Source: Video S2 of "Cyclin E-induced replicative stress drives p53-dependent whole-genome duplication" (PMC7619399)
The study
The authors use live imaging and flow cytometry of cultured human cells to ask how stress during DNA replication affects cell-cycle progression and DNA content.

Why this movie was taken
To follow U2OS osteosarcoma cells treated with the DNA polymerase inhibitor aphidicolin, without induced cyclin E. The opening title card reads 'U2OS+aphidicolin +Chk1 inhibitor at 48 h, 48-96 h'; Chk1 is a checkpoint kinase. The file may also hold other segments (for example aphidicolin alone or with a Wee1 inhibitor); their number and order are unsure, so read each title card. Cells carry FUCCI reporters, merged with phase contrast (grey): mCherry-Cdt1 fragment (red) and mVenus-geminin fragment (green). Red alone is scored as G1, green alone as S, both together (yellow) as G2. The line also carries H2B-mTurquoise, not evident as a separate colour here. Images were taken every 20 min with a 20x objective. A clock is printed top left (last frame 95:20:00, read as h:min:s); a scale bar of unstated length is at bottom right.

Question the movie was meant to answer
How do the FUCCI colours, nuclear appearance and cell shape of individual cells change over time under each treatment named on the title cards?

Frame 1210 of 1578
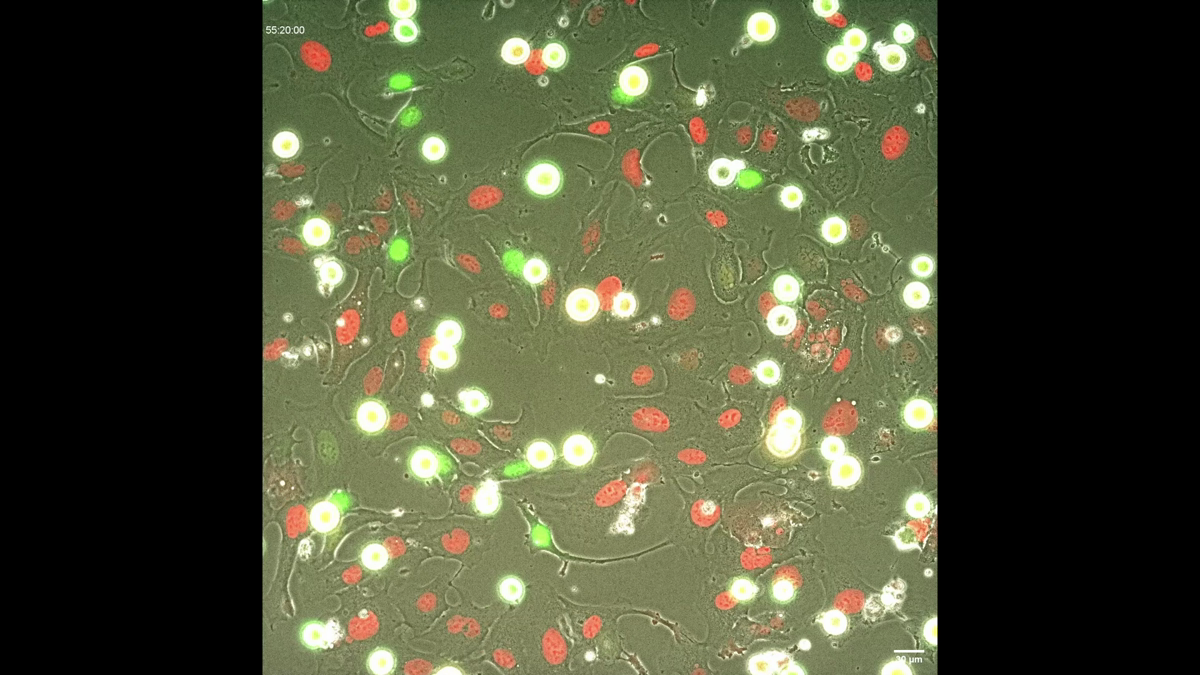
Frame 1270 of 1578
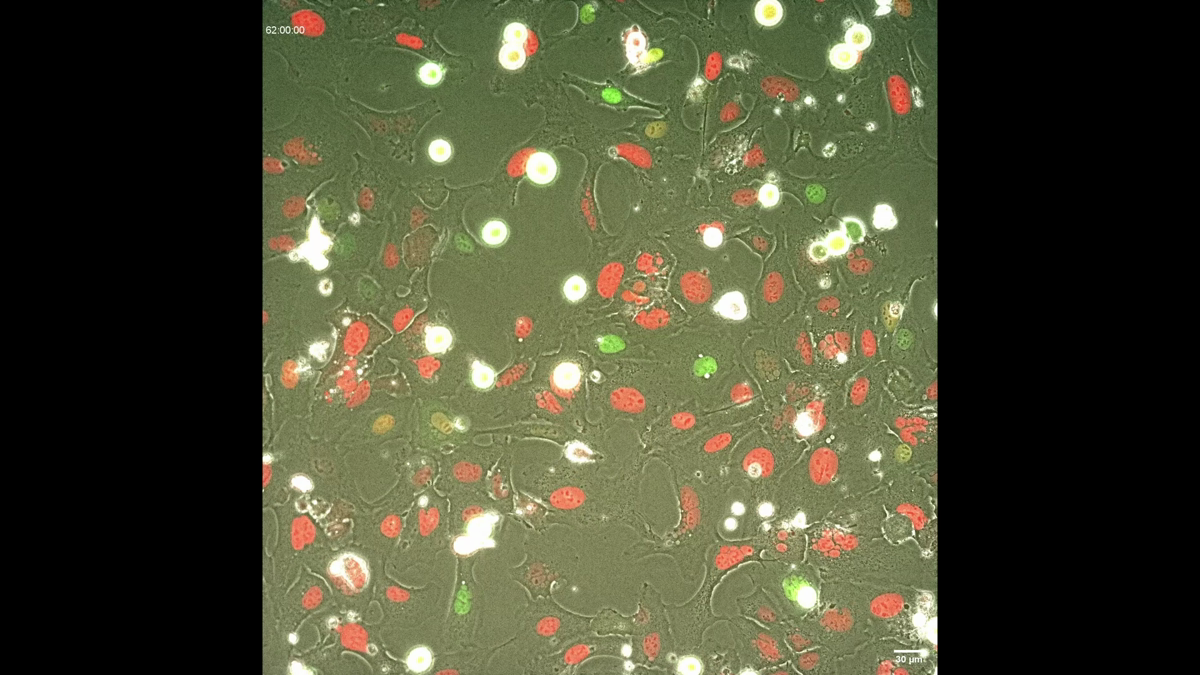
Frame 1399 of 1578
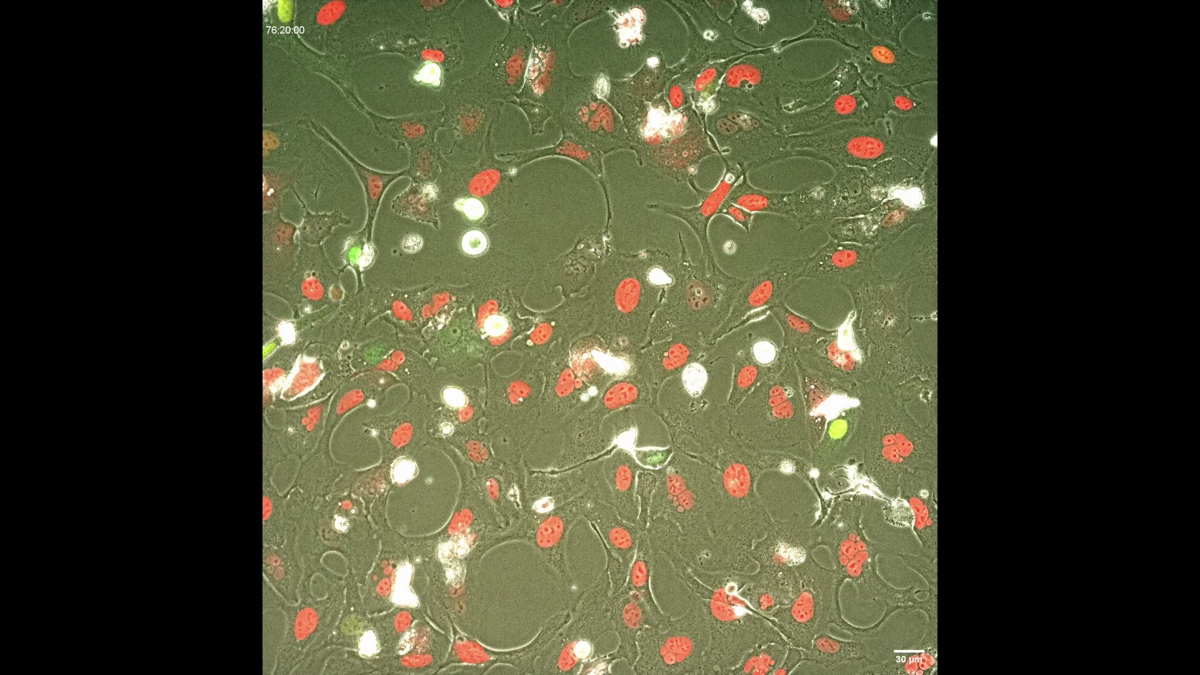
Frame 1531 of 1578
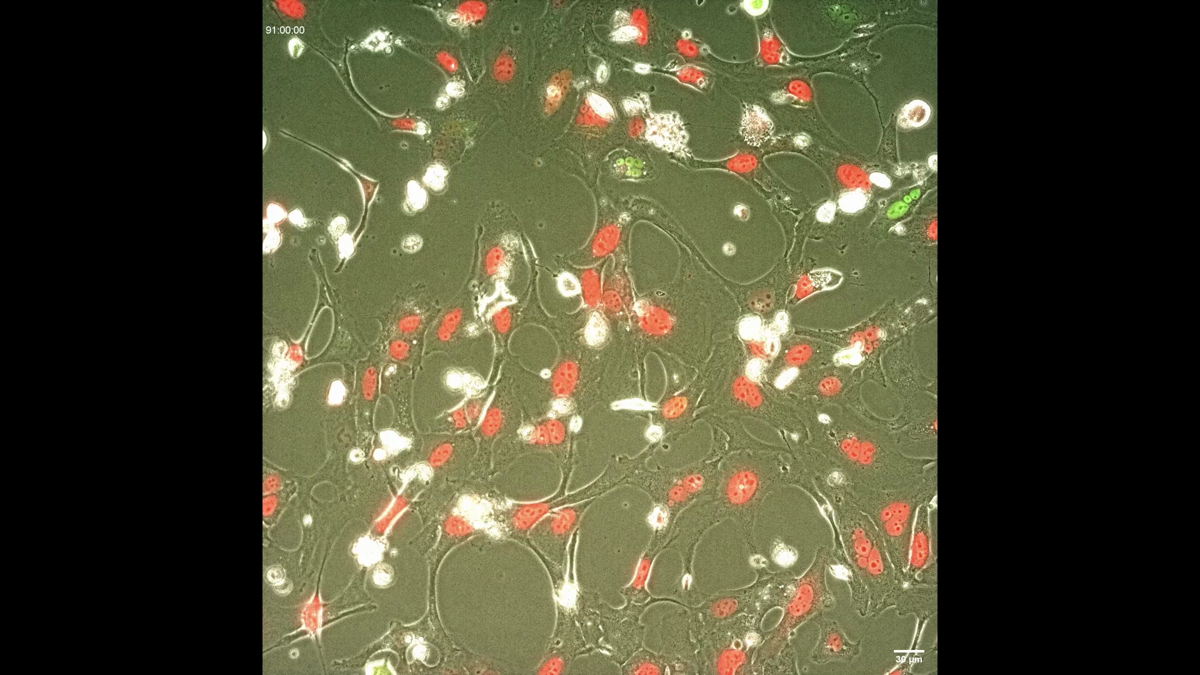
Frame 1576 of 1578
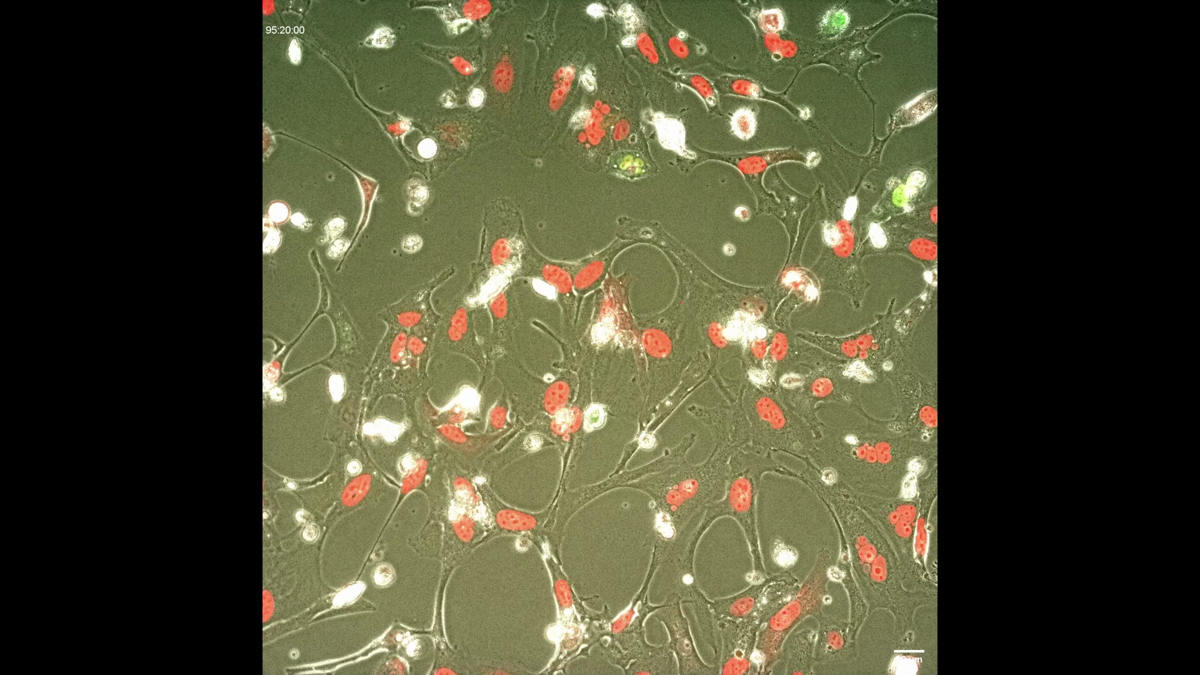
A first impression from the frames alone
Two nuclei gain geminin for hours without losing Cdt1, then return to Cdt1 alone. Seen: the flat nucleus gains geminin from about 83 h, is brightest near 89:00 and is Cdt1-only by about 92:00; the lobed nucleus is mixed at about 83 to 91 h and then Cdt1-only. Cdt1 stays present and neither rounds. By colour alone this would be scored as G2. Inference: APC/C was transiently inactivated without PCNA-dependent Cdt1 destruction, as if S-phase commitment was reversed before origins fired. This would be an aborted G1-to-S transition rather than bypass from G2, and snapshots would confuse the two.

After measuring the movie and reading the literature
G1-coloured nuclei briefly gain geminin, then lose it
In a movie of cancer cells under replication stress plus a checkpoint inhibitor, at least seven nuclei coloured as G1 built up the S/G2 marker geminin over hours and lost it again while keeping the G1 marker and without rounding up, so a single picture taken mid-way would have scored them as G2.

What cannot be settled comes first. The files hold no marker of replication, DNA content, CDK activity or p21, so neither the cause of the pulses nor 'reversed before origins fired' can be tested. Nor was a link to stress shown: the Video S1 screen found no pulse, but only 5 and 3 ordinary S entries.

The observation itself holds for 2 of 2 nuclei. The flat nucleus carries Cdt1 alone from about 51 h by automatic track. Geminin rises from about 82 h, peaks at 88.7 h and is gone by 91.7 h, with Cdt1 near 80-90 except where a bright body overlaps it. The lobed nucleus does the same more weakly, with debris on it and a mask that grows; it respread from a rounded cell at about 73 h. The ring around the flat nucleus stays near background, the rise precedes contact with the bright body, and other red nuclei do not change.

Complete pulses were seen in 7 nuclei of one movie: 5 with Wee1 inhibitor and 2 with Chk1 inhibitor, among 124 and 251 red-only track fragments. With aphidicolin alone there was none complete among 211, and one nearly complete. These are minimum counts, since the screen missed the flat nucleus and some candidates were not inspected. Three of the seven follow a seen rounded stage. One of seven (B253) later loses Cdt1 as geminin rises again, showing that its Cdt1 degron works and that a pulse need not end the attempt to cycle. Several results go the other way: C224 and C160 have Cdt1 changing along with geminin, and some red nuclei gain geminin without returning.

The inferred reading, about 65% likely, is a temporary partial loss of APC/C-Cdh1 activity in a G1-like state without Cdt1 destruction. Silent or stalled S phase with Cdt1 kept is the main rival.

In what I could see, the source paper scores double colour as G2 and does not report such pulses: Methods and keyword passages, supplement text and Figs S1 and S3. Its main figures were not available. The nearest opened paper, PMC12488482, already shows transient G1 inactivation of APC/C with a geminin reporter after mitogen release; PMC7576148 shows reversible inactivation when CDK4/6 is blocked. What remains new is the setting, in seven nuclei. Some double-positive nuclei in such snapshots need not be G2.

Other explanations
1. Silent or stalled S phase with Cdt1 kept, then damage-induced APC/C-Cdh1 reactivation. For: aphidicolin is reported at 1 uM with p21 up; delayed reactivation after damage is known. Against: no green-only phase in the pulses, and other tracks under the same drugs lose Cdt1. Not excluded without EdU or PCNA; about 20%.

2. First-time G2 mitotic bypass. Against: the flat nucleus is red alone for about 31 h by automatic track; 3 of 7 follow a seen rounded stage. Origin was not established for the other four. About 5%. A 4N G1-like state (EC-G1 or slipped) is compatible with the best reading.

3. Haze, bleed-through, display scaling or debris. Excluded for the flat nucleus by ring, neighbour and timing tests; less firmly for C458 and C224, which carry debris. About 3%.

4. Reporter expression change. Against: Cdt1 does not rise and fall with geminin in most traces, but it does peak with geminin in C224 and C160. About 5%.

5. Focus or flattening. Against: flat-nucleus area and Cdt1 are steady away from overlaps. About 2%.

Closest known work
Nearest: PMC12488482 (opened, passages; a second search for stress and U2OS terms gave no match). Same: a geminin-based reporter rises and falls before its sustained G1/S rise, through transient partial APC/C inactivation (mTOR, phosphatase). Differs: starved MCF-10A after mitogen, about 1-6 h; here pulses of about 5-12 h in U2OS under aphidicolin plus a checkpoint inhibitor.

PMC7576148 (opened, passages): with CDK4/6 inhibited, APC/C-Cdh1 inactivation is at first reversible; CDK1/2 inhibition makes the degron signal fall. Differs: an imposed second inhibitor, other drugs.

PMC8343065 (review, opened, passages): inactivation is usually irreversible; exceptions are Emi1 loss and delayed damage-induced reactivation (Wiebusch and Hagemeier 2010, Segeren 2020, seen only as cited there).

PMC12316910 (abstract only): G2-to-G1 collapse after damage; differs in starting from G2.

Left as new: only the setting, 7 nuclei in one movie.

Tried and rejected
- Could not be run: EdU, PCNA, CDK2, p21, DNA content (not in the files).
- Specificity to stress: Video S1 gave 0 pulses in 90 control and 112 +Dox red tracks, but only 5 and 3 ordinary red-to-green entries, so the test is too insensitive to count.
- Haze, bleed-through: rejected for the flat nucleus.
- Automatic candidates: C 5, B 3, A 1. Rejected on sight as track jumps: B520, A100. Not inspected, not counted: C76, C96. The flat nucleus (C218) and C160 were listed as 'no return' and added after checks, so the automatic screen misses real pulses.
- Not counted: A733 (geminin still +10 at its end), C201 (rounds), A783, B362, B542 (no return), B172 and B226 (weak). Other 'kept' tracks were not inspected.
- A check printed no output; tracking was rerun in checks.

